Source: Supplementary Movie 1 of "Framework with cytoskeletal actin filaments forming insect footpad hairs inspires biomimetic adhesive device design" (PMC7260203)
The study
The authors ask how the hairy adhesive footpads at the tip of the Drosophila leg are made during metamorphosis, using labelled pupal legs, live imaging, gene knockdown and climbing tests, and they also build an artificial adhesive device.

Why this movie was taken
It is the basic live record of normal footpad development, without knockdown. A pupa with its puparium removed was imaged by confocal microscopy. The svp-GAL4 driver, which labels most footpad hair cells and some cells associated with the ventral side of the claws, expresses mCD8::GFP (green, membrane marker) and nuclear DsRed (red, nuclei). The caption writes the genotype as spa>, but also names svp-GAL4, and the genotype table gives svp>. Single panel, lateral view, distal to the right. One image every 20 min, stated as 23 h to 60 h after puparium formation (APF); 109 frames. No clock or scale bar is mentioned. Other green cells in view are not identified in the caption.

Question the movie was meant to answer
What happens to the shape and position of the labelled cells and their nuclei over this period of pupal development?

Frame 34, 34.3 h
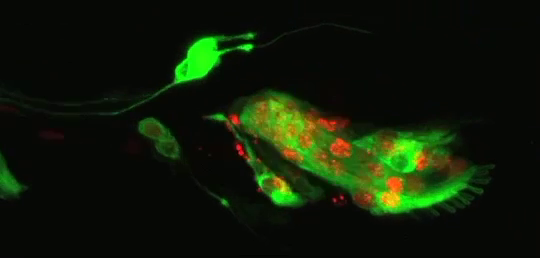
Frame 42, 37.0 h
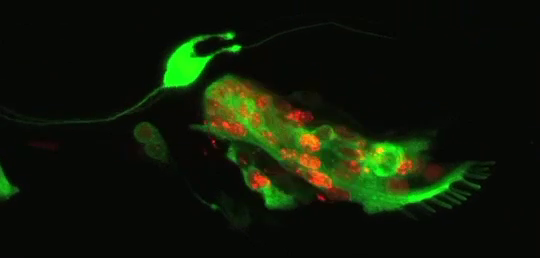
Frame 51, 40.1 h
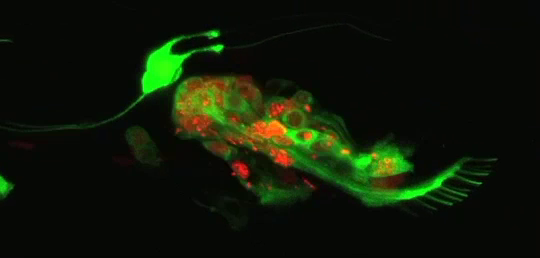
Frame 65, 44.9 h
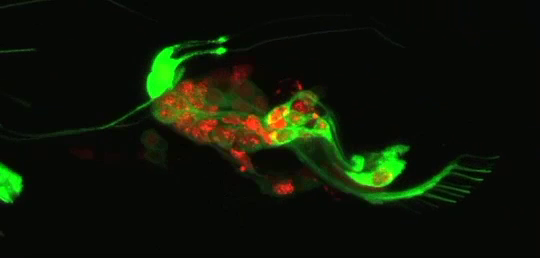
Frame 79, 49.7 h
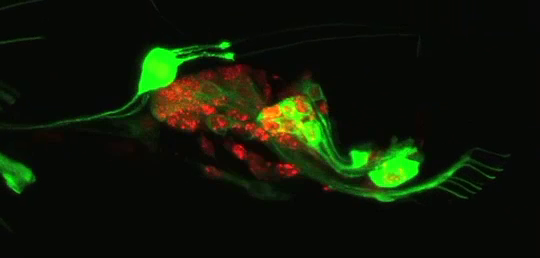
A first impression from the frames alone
A second cell population seems to repeat the stretch, but stops halfway and ends at a different distal site. Seen: ring-outlined nucleated cells leave the dorsal distal region at about 38-41 h, collect midway by 41.8 h, and stay connected by clear strands to a small block next to the claw-associated cell, not to the hair fringe. Inference: the strands are the drawn-out distal parts of these cells, so the same rule (distal end fixed, nucleus withdrawn) acts in two populations with different end points. The geometry, with many cell bodies converging by cables on one small distal plate, would suit tendon or unguitractor cells. The different stopping distance would need population-specific control.

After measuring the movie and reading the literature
Cells beside footpad hairs also withdraw, probably claw cells
While a fly's footpad forms, a few cells next to the hair-making cells also draw their bodies back into the leg, staying joined by thin stalks to the claw base, although that base moves too, so their far ends are not simply fixed.

The claim's 'distal end fixed' part came out against it, and the identity test (claw marker with svp in the same leg) cannot be run here. What survives is narrower.

Footpad hair cells leave their tips outside and pull their bodies back into the leg. The first reader saw a second group stop midway, joined by strands to a small block near the claw. The group, the strands and the block are real. The stated start is late: tracked bodies already move at about 33-34 h.

The claw base moves too. The claw cell shifts about 34 pixels proximally over frames 36-60, and the block 15 pixels over frames 44-50 before settling, while two fringe points stay within 7 pixels. The proper test is whether bodies move away from the base. In Movie 1 all three tracked bodies do, but only one clearly beyond tracking error (ring B to claw cell, 53 to 87 pixels). In the Act5C knockdown movie one of two does (145 to 205 pixels) and the other shows none. Bodies in the hair root could not be tracked reliably (0 of 4), so hair and midway cells are compared by eye only.

The clone test proposed by the first reader already exists in the paper. In Movie 2, one well-isolated midway body sends a thin stalk past the bend at the claw base to a leaf-like plate, other fine processes reach the block, and a hair-cell process runs underneath. That rules out the hair-cell explanation for that one stalk, and shows several endings rather than one. Movie 3 shows the same arrangement; with elav-Gal80 present these are unlikely to be neurons.

Identity rests on shape. Bar-GAL4, annotated as claw, gives midway bodies and a strap into the claw; nuclei sit near the claw base at 36 h and midway at 40 h. The long tendon forms earlier, as a tube to the femur. So claw cells are more likely than tendon, though the block alone could be a joint or unguitractor part.

The paper displays these cells but credits withdrawal only to footpad-forming cells; Supplementary Fig. 4 adds nothing on them. A later tarsus study dates claw formation to 27-50 h without describing this in the passages read. The finding is a modest, partly measured extension. Nothing here tests force, mechanism or a dedicated stopping control; joint movement of claw base and cells accounts for part of the motion. Next: Bar and svp double label with single-cell clones filmed from 28 to 45 h, measuring body-to-claw distance.

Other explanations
1. Whole claw base and midway cells shift proximally together, with little stretch: for, the base moves 20-34 px and ring A and the Movie 3 upper ring show no gain beyond error; against, ring B and the Movie 3 low ring do. About 20% as the main account; certainly part of the motion.
2. Strands are hair cells passing underneath: the clone shows a separate hair process on a lower route and the hair bundle is a distinct cable. About 5% as full explanation; lagging hair-cell bodies within the group are likely.
3. Tendon or unguitractor: for, convergence on a small block; against, the long tendon invaginates far earlier as a tube to the femur, and Bar claw label gives the same geometry. About 10%; the block alone could still be an unguitractor or joint part.
4. Sensory neurons: the group persists with elav-Gal80 in Movie 3 while the bright dorsal neuron-like cell of Movie 1 is absent. About 2%.
5. Focus, drift or driver onset: late GFP rise and saturation (0.8% to 3.1%) make brightness unusable, but fringe controls stay put while bodies move. About 3%.
6. Leg geometry or a nearer anchor sets the stopping place, with no dedicated control: not tested, not excluded.

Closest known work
PMC7260203 (source, opened): nearest. Same body-withdrawal rule stated for footpad-forming cells, plus uncommented stills of claw cells with long straps. Left as new: live record that some neighbouring, probable claw, cells retreat midway while joined to a claw base that itself moves.
PMC11611951 (opened, keyword passages): tarsus live imaging; dates claws and pulvilli mainly to 27-50 h APF, cites Kimura 2020 for pulvilli; no claw-cell withdrawal in passages read.
PMC6451353 (opened, keyword passages): long tendon from the T5/pretarsus boundary, early, tubular; differs in time and shape.
Betz 2003 (Stenus, single-cell hair), cited in the source, not opened. Eight searches gave no paper on claw-cell shape; closed-access anatomy not reachable.

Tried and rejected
Fixed distal end: my first reading said near-stationary from frame 49; extending back to frames 36-45 showed the base moving, so withdrawn. Automatic tracking of all midway bodies: 4 of 6 seeds valid to frame 45, 2 of 6 to frame 38; hair-root bodies 0 of 4. First Movie 3 tracks: all bodies, both leaves and the claw cell failed the return check (errors 10-69 px) while the fringe passed (1-3 px); re-seeded tracks gave one usable body. Row scans for strands and red-pixel counts: limited by saturation, resolution and brightness change; the midway red count is not a monotonic rise (1965 at frame 34, 917 at 42, 1719 at 79). Departure at 38-41 h: rejected. Tendon identity: disfavoured. Movie 3 raw frames are mostly triplicates.

